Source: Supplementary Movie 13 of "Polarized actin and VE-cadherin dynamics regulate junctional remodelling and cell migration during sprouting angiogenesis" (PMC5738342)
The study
The authors use cultured human umbilical vein endothelial cells (HUVECs), as well as mouse and rat retinas, to examine how the growth factor VEGF affects cell shape, cell junctions, the cytoskeleton and migration in blood vessel formation.

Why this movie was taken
It follows activity of the small GTPase Rac1 in living cells. Confluent HUVECs carry the FRET sensor Raichu-Rac1. Left panel: PBS control. Right panel: VEGF (50 ng/ml in the methods), 24 hours. Only sensor-expressing cells are visible; unlabelled neighbours in the layer appear black. Colour shows the YFP/CFP ratio on a bar from 0 (dark blue) through green to red and pinkish grey (4); a higher ratio means more Rac1 activity. The printed clock is hh:mm, starting at 00:00 and reading 00:15 in the last frame; the sequence is replayed, marked "repeat". White arrows are added by the authors. Scale bars 20 µm.

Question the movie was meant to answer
How high is Rac1 activity, where in the cell is it found, and how does it change over time, with and without VEGF?

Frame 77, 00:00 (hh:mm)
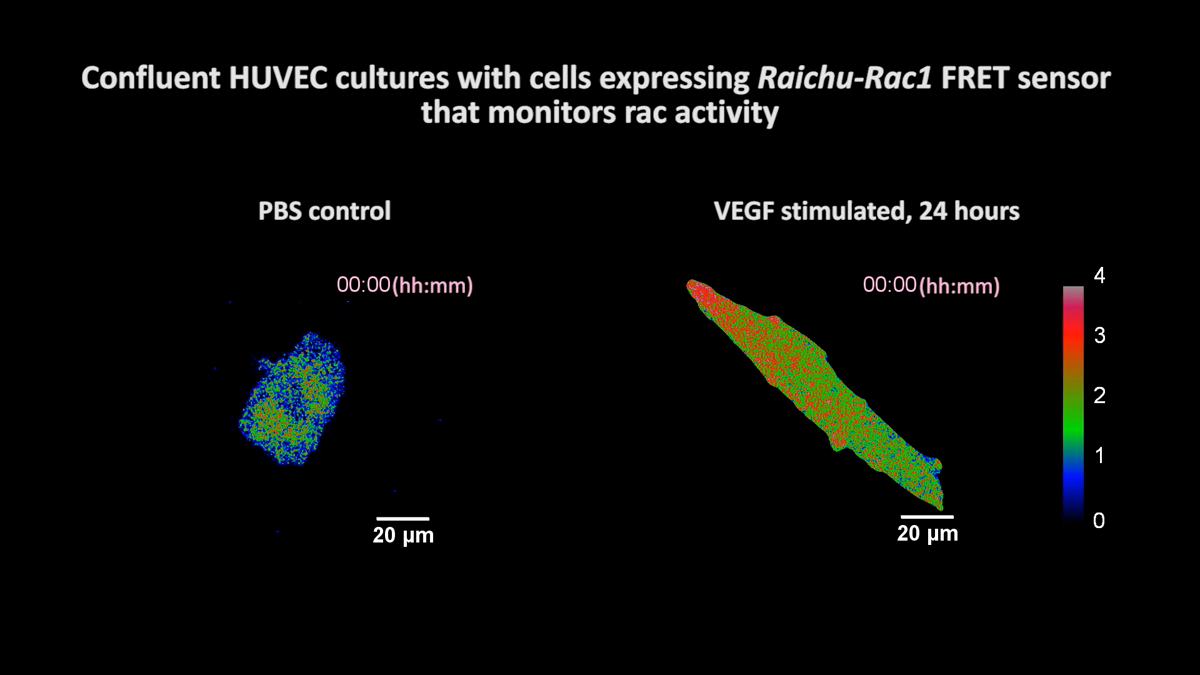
Endothelial cells form a monolayer in which VE-cadherin junctions must hold while individual cells change shape and move. Rac1 helps to reconcile these demands: exchange factors load it with GTP, and active Rac1 drives branched actin assembly through WAVE and Arp2/3, pushing out lamellipodia, including small ones at junctions. In other work, VEGF acting on VEGFR2 recruits Rac exchange factors such as Vav2. In the Raichu sensor, GTP-bound Rac1 folds onto a PAK-derived binding domain, bringing CFP and YFP together and raising the ratio, so it reports the local balance of activation and inactivation.

After 24 hours of VEGF, the cell is strongly elongated, roughly 130 µm long, and its Rac1 activity is high and polarized. The local ratio is about 1.5–2.5 through most of the body, rises to about 3 at one tapered tip, with single spots near 4, and falls to about 1.5–1.8 toward the other end, where one corner is near 1. The PBS cell is compact, about 50 µm long, with a lower ratio, mostly 0.5–2 and averaging about 1, and no clear pole of activity; its speckle is probably partly noise from weak signal. The active tip is probably the VEGF cell's front, but one frame cannot show movement. The next minutes will test whether this polarity persists or fluctuates.

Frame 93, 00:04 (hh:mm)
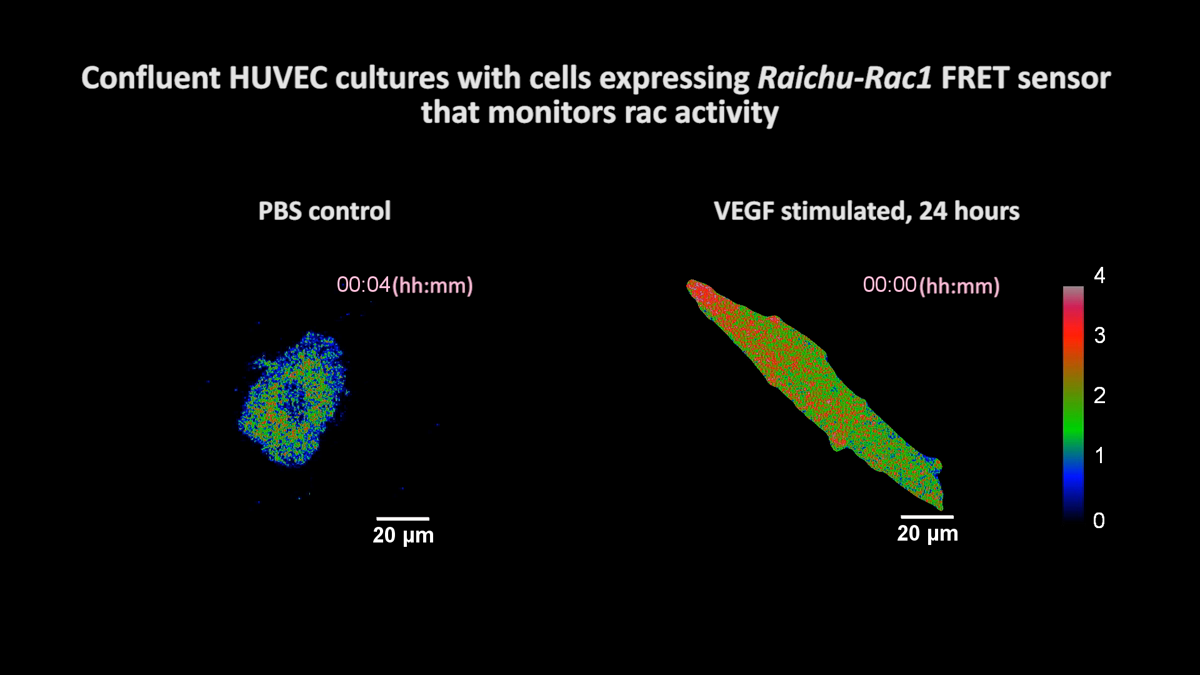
The unstimulated endothelial cell keeps Rac1 activity low and without a dominant pole, and changes shape only slightly over these four minutes. Its body outline stays in place and no broad protrusion forms, but faint signal comes and goes at the margin: the small side process reaches about 2 µm farther out from 00:01 onward, and a spot lies about 4 µm beyond one end from 00:01 to 00:03 and is gone at 00:04. These may be tiny protrusions near the detection limit. The ratio stays mostly around 1–2 in a broad zone around the cell centre and falls below 1 at much of the edge, so activity is not concentrated where a lamellipodium would form. Basal exchange-factor and GAP activities are probably near balance, with no persistent local input to build a front.

A low-ratio centre, faint at the start, is now clearer, making the surrounding zone look ring-like. It is probably the nucleus, where little membrane-targeted sensor would be expected, so weak signal may make the ratio there unreliable. The cytoplasm around it shows no rise.

The VEGF cell's clock is still at 00:00, so its unchanged pattern does not yet show that polarity persists.

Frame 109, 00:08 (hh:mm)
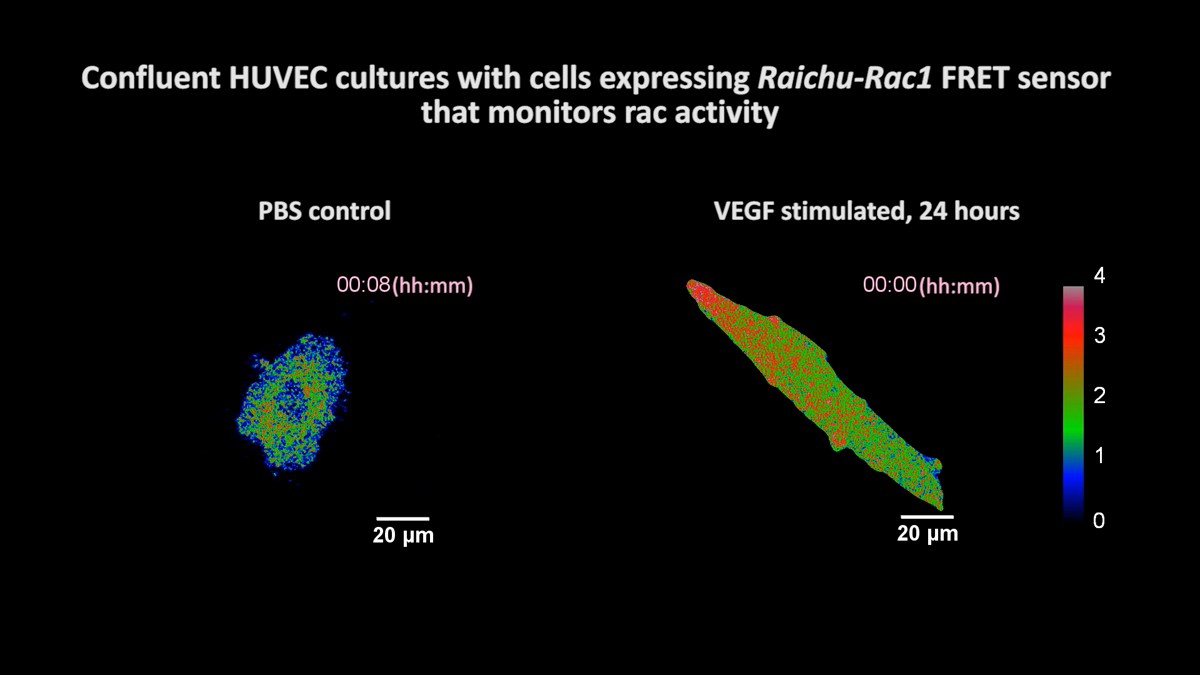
The unstimulated cell holds its low Rac1 state for another four minutes, with no broad protrusion or retraction. Rac1 cycling and membrane turnover can change within seconds to minutes, so this stability suggests that activation and inactivation stay nearly balanced, rather than that the system is too slow to respond.

The low-ratio centre keeps its place and size, which supports its being the nucleus. The ratio around it remains about 1–2, and the two higher patches, reaching about 2, lie in the cytoplasm on opposite flanks of the nucleus, where they have been since the start. Neither patch spreads to the margin or comes with an advancing edge, so this is at most a weak bias, not a front.

The edge is a little busier than the interior. One end edges outward by about 1–2 µm, faint low-ratio signal appears 2–3 µm beyond one flank from 00:06, and the small side process shortens at 00:07 and is longer again at 00:08. The low margin may be partly exaggerated because the thin periphery gives little signal.

The VEGF cell is still held at 00:00, so its dynamics remain untested.

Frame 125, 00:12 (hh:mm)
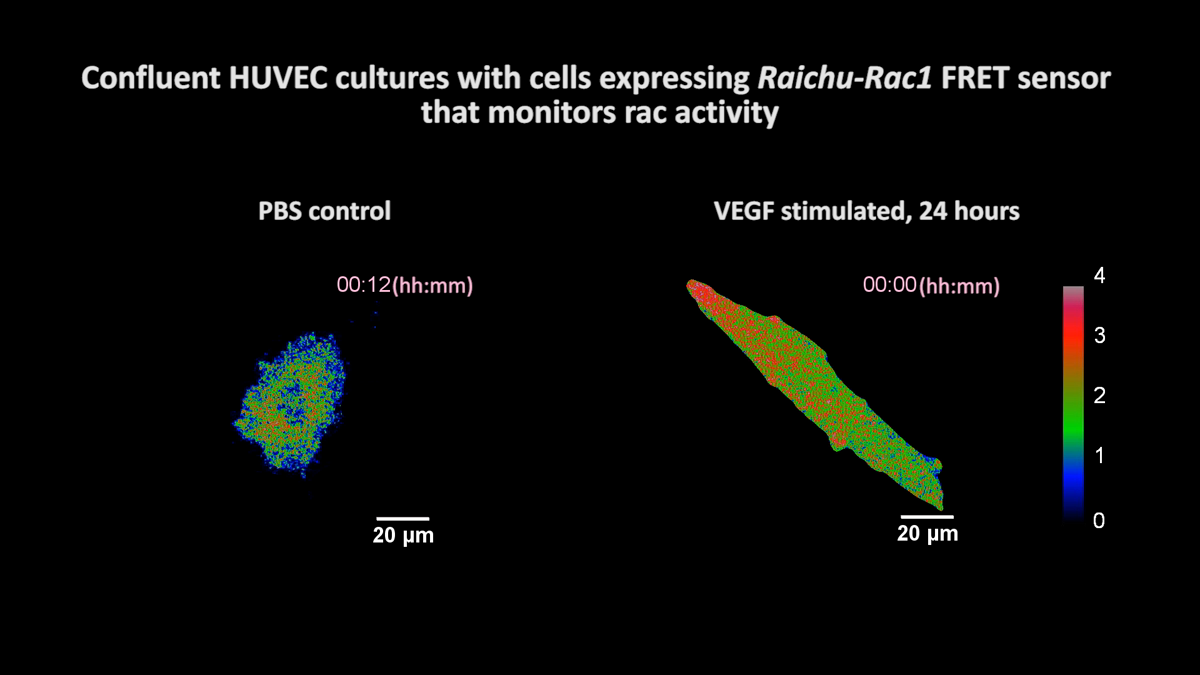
The unstimulated cell's ratio steps up slightly at 00:09 while its edge is briefly most active, but it stays well below the VEGF cell and builds no front. The two cytoplasmic flanks of the nucleus, level until 00:08, rise by roughly 10% within a minute or two and then stay there, with many spots at 2–2.5. The probable nucleus, where little membrane-bound sensor is expected, rises too, and stray specks increase around the cell. A simultaneous rise everywhere fits a change in focus or detection at least as well as Rac1 activation.

At the same minute, low-ratio signal reaches about 8 µm beyond one flank as a spur. It grows from fainter signal already 2–3 µm out at 00:08, is back to about 2 µm at 00:10 and is gone by 00:11. It is probably a short-lived protrusion seen near the detection limit. Its ratio is below 1, so it carries no visible Rac1 peak.

Active Rac1 on perinuclear membranes could contribute to the flank patches, as endomembrane pools have been described in other cells, but thicker cytoplasm with more sensor could also give this pattern.

The VEGF cell remains held at 00:00.

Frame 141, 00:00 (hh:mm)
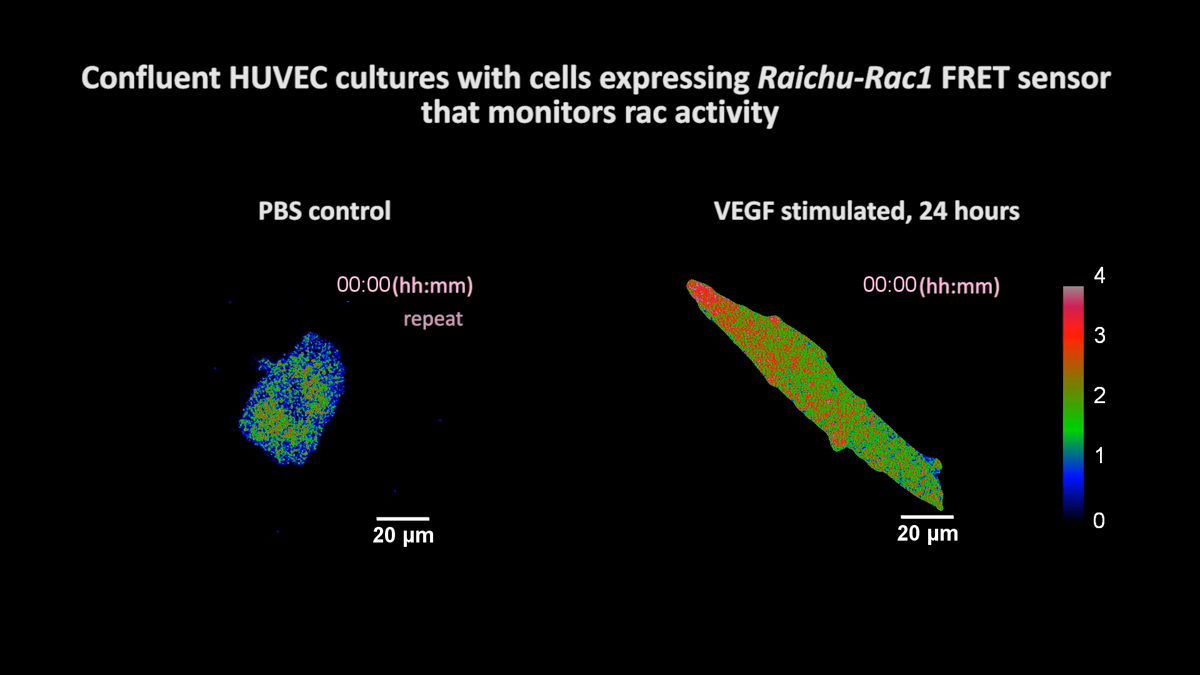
The unstimulated cell finishes its 15 minutes with Rac1 activity still well below the VEGF cell's and no dominant pole. The return to 00:00 is a replay, so the apparent drop in ratio is not Rac1 inactivation, but it does allow a direct comparison of start and end.

Both cytoplasmic flanks of the nucleus already stand out at the start, at about 1.5–2, and by 00:15 both have many spots at 2–2.5. This is a modest rise in a stable pattern, and between 00:12 and 00:15 it has stopped climbing. Slight basal activation could explain it, but so could a shift in focus or background.

The cell's outline is nearly, but not quite, the same. One end lies about 3–4 µm farther out than at 00:00, and most of the remaining margin lies 1–2 µm out. At 00:14 faint signal again reaches about 3 µm beyond one flank and beside the small side process, and at 00:15 it is gone from the flank. This could be slight spreading with small probing extensions, but changing signal at a thin edge could mimic it, and no broad lamellipodium forms.

The VEGF cell remains held at 00:00.

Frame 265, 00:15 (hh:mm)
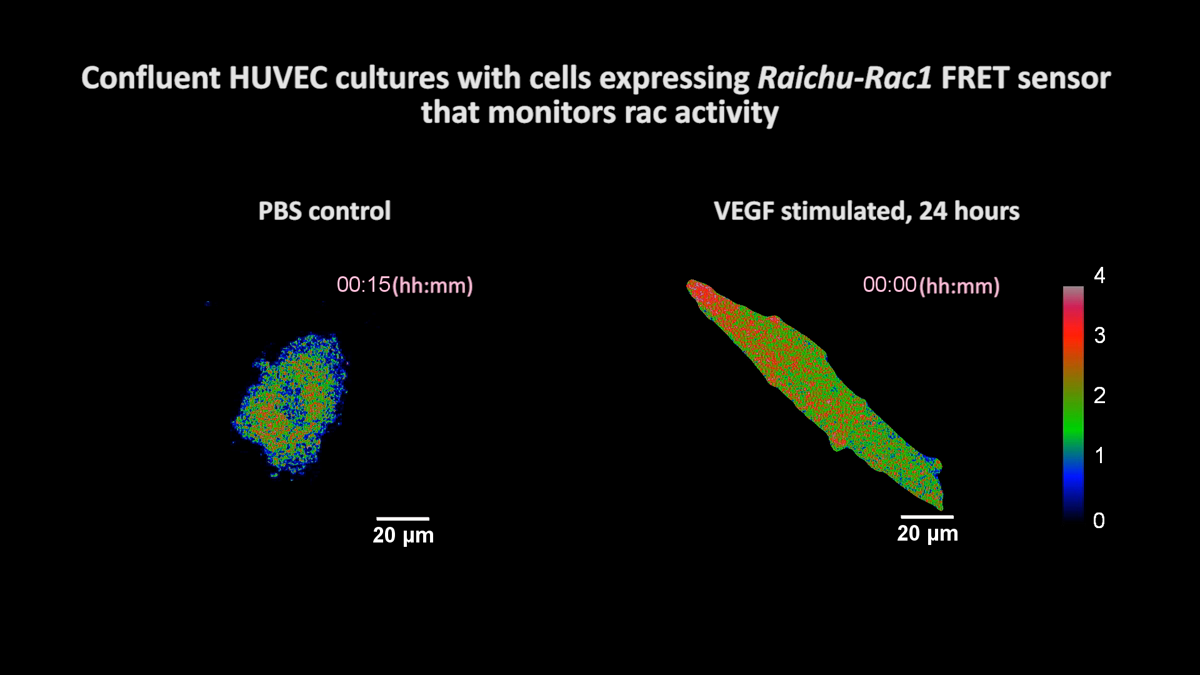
The replay covers the same 15 minutes of the unstimulated cell, so it adds no independent evidence, but it clarifies how the small changes develop. The ratio does not rise steadily or spread as a wave from one site. Both flanks of the nucleus stay at about 1.5–1.7 until 00:08, step up together at about 00:09, and then hold near 1.8–2, with many spots of 2–2.5. The nuclear region rises with them. A step shared by a region expected to hold little membrane-bound sensor leans toward a shift in focus or background over Rac1 activation, though cytoplasm above or below the nucleus could contribute. Bleaching fits less well, because YFP is prone to bleaching [PMC5607329], which would lower the ratio.

The margin behaves differently: it creeps outward from the first minutes, and the detectable area grows by about 15% overall, most at one end, with a brief maximum at 00:09. A few micrometres in 15 minutes, at a ragged, low-ratio edge, is probably slow spreading or changing detection rather than Rac1-driven lamellipodial advance.

The VEGF cell remains held at 00:00: its higher, polarized activity is shown, but its persistence is still untested.

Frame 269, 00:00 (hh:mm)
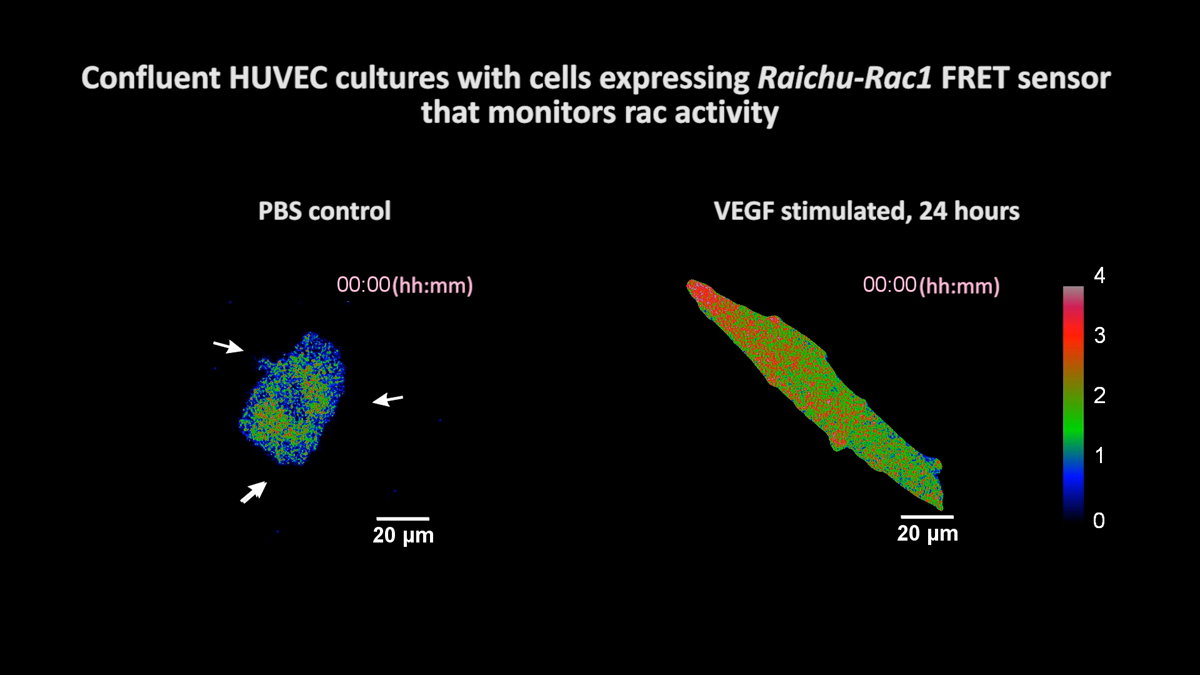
The unstimulated cell is shown at 00:00 again, so the lower ratio is the replay restarting, not Rac1 being switched off. The authors now mark three well-separated stretches of margin: beside the small side process, along one flank, and near one end of the cell. At all three the ratio is mostly below 1, well under the 1.5–2.5 of the cytoplasm flanking the nucleus. The arrows probably direct us to small, local edge activity spread around the perimeter, which would fit a cell held by neighbours on every side without a dominant front, but at this instant none of these sites is a Rac1 hotspot.

Comparing 00:15 with 00:00 supports a dispersed change: the detectable margin lies about 3–4 µm farther out at the marked end and mostly 1–2 µm farther out elsewhere, including the opposite end. This fits weak, largely unpolarized spreading, or better detection of a thin edge.

The VEGF cell is still held at 00:00.

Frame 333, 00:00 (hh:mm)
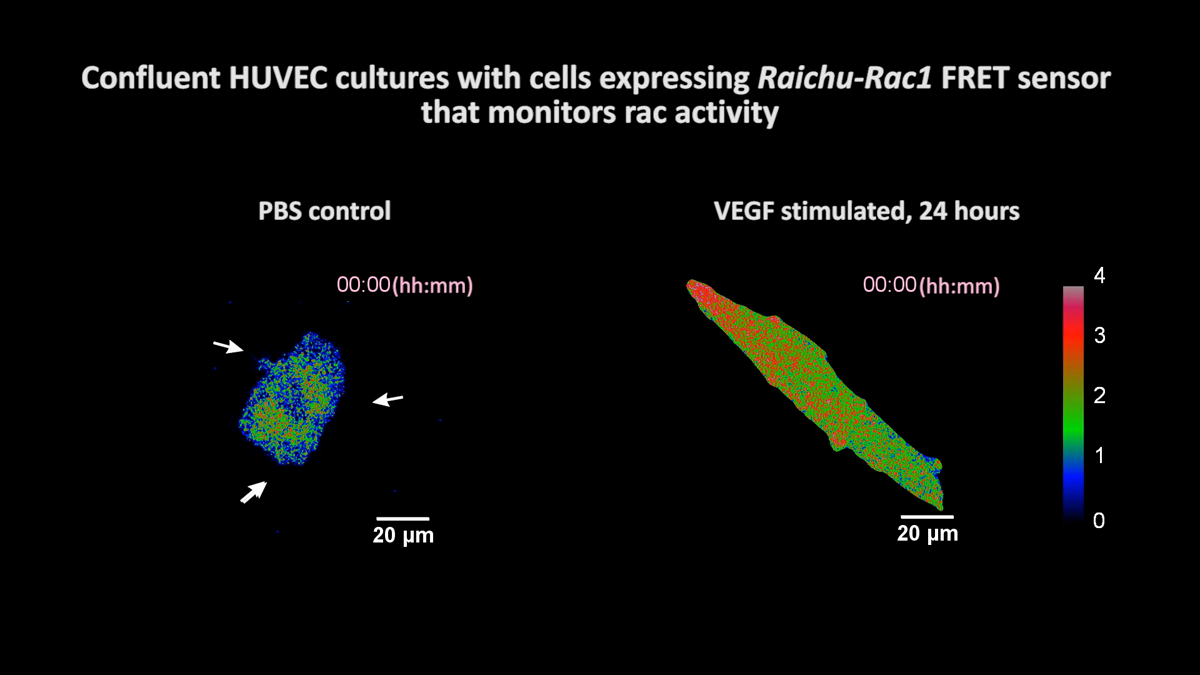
The unstimulated cell seems to probe its surroundings with small, short-lived edge extensions at separate places instead of building one front. This is the same 15 minutes replayed, so it is not new evidence, but the marked sites can now be followed. Beside the small side process, faint signal reaches about 2–3 µm farther out for most of 00:01 to 00:09, with a lapse at 00:07, shrinks to a stub at 00:11, and returns by 00:13–00:14. At the marked flank, signal 2–3 µm out at 00:06–00:08 becomes a spur of about 8 µm at 00:09, falls back at 00:10, is gone at 00:11, and weakly reappears at 00:14. Near the marked end, a spot lies beyond the margin at 00:01–00:03 and again from 00:05 to 00:10, and by 00:13 a short tip projects nearby.

In other endothelial layers, junction-associated lamellipodia of 1–5 µm form over about 5 minutes [PMC7815704], and the authors probably mean these. However, the ratio at these sites stays mostly near or below 1, while the strongest signal is around the nucleus, so local Rac1 activation is not shown; weak edge signal could hide it.

The VEGF cell is still held at 00:00.

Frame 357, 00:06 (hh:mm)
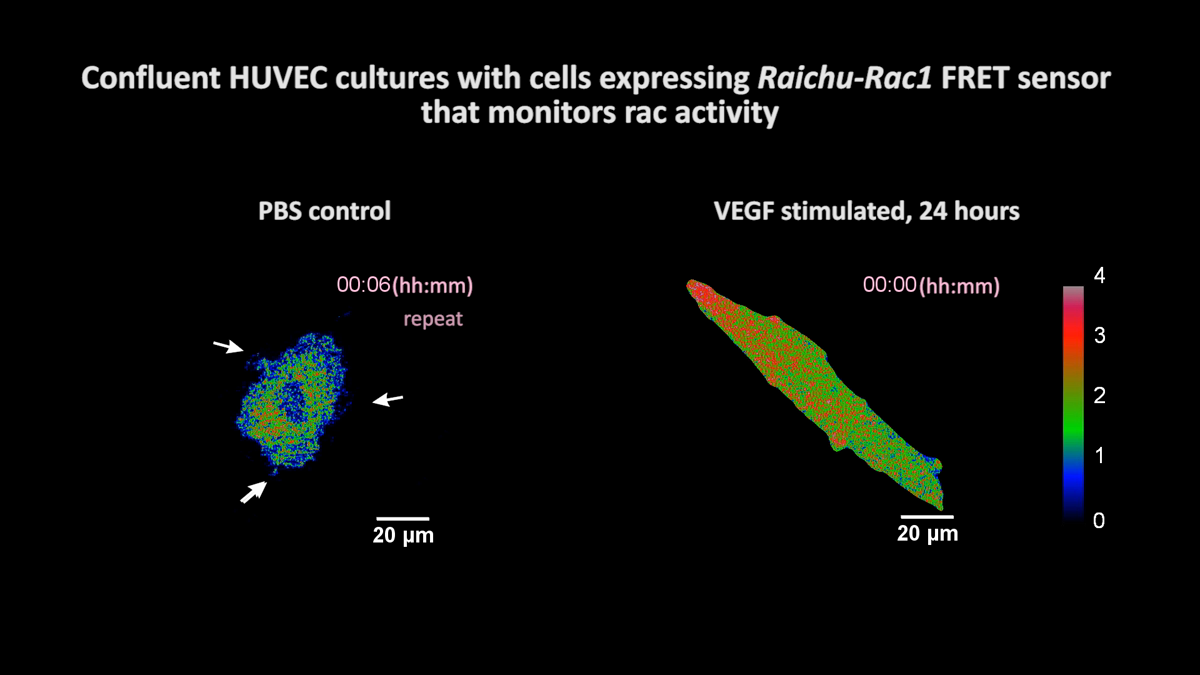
The unstimulated cell's edge activity again looks small and intermittent at separate sites, with no front emerging. This is the same recording replayed, so it adds detail rather than independent support. Beside the small side process, faint signal lies about 2 µm farther out from 00:01 to 00:06, with scattered specks beyond it until 00:03 that are gone at 00:04. At the marked end, a spot lies beyond the margin from 00:01 to 00:03, is gone at 00:04, is back by 00:05, and forms a short tip at 00:06. Faint signal also appears 2–3 µm beyond the marked flank by 00:06.

Recurrence at one site suggests a thin protrusion passing in and out of detectability, probably a small lamellipodium or filopodium, though isolated background specks also recur in place. These edges read mostly below 1, while the strongest ratio, about 2, stays in the cytoplasm flanking the nucleus. Protrusion is therefore not visibly tied to a local Rac1 peak.

The VEGF cell is still held at 00:00.

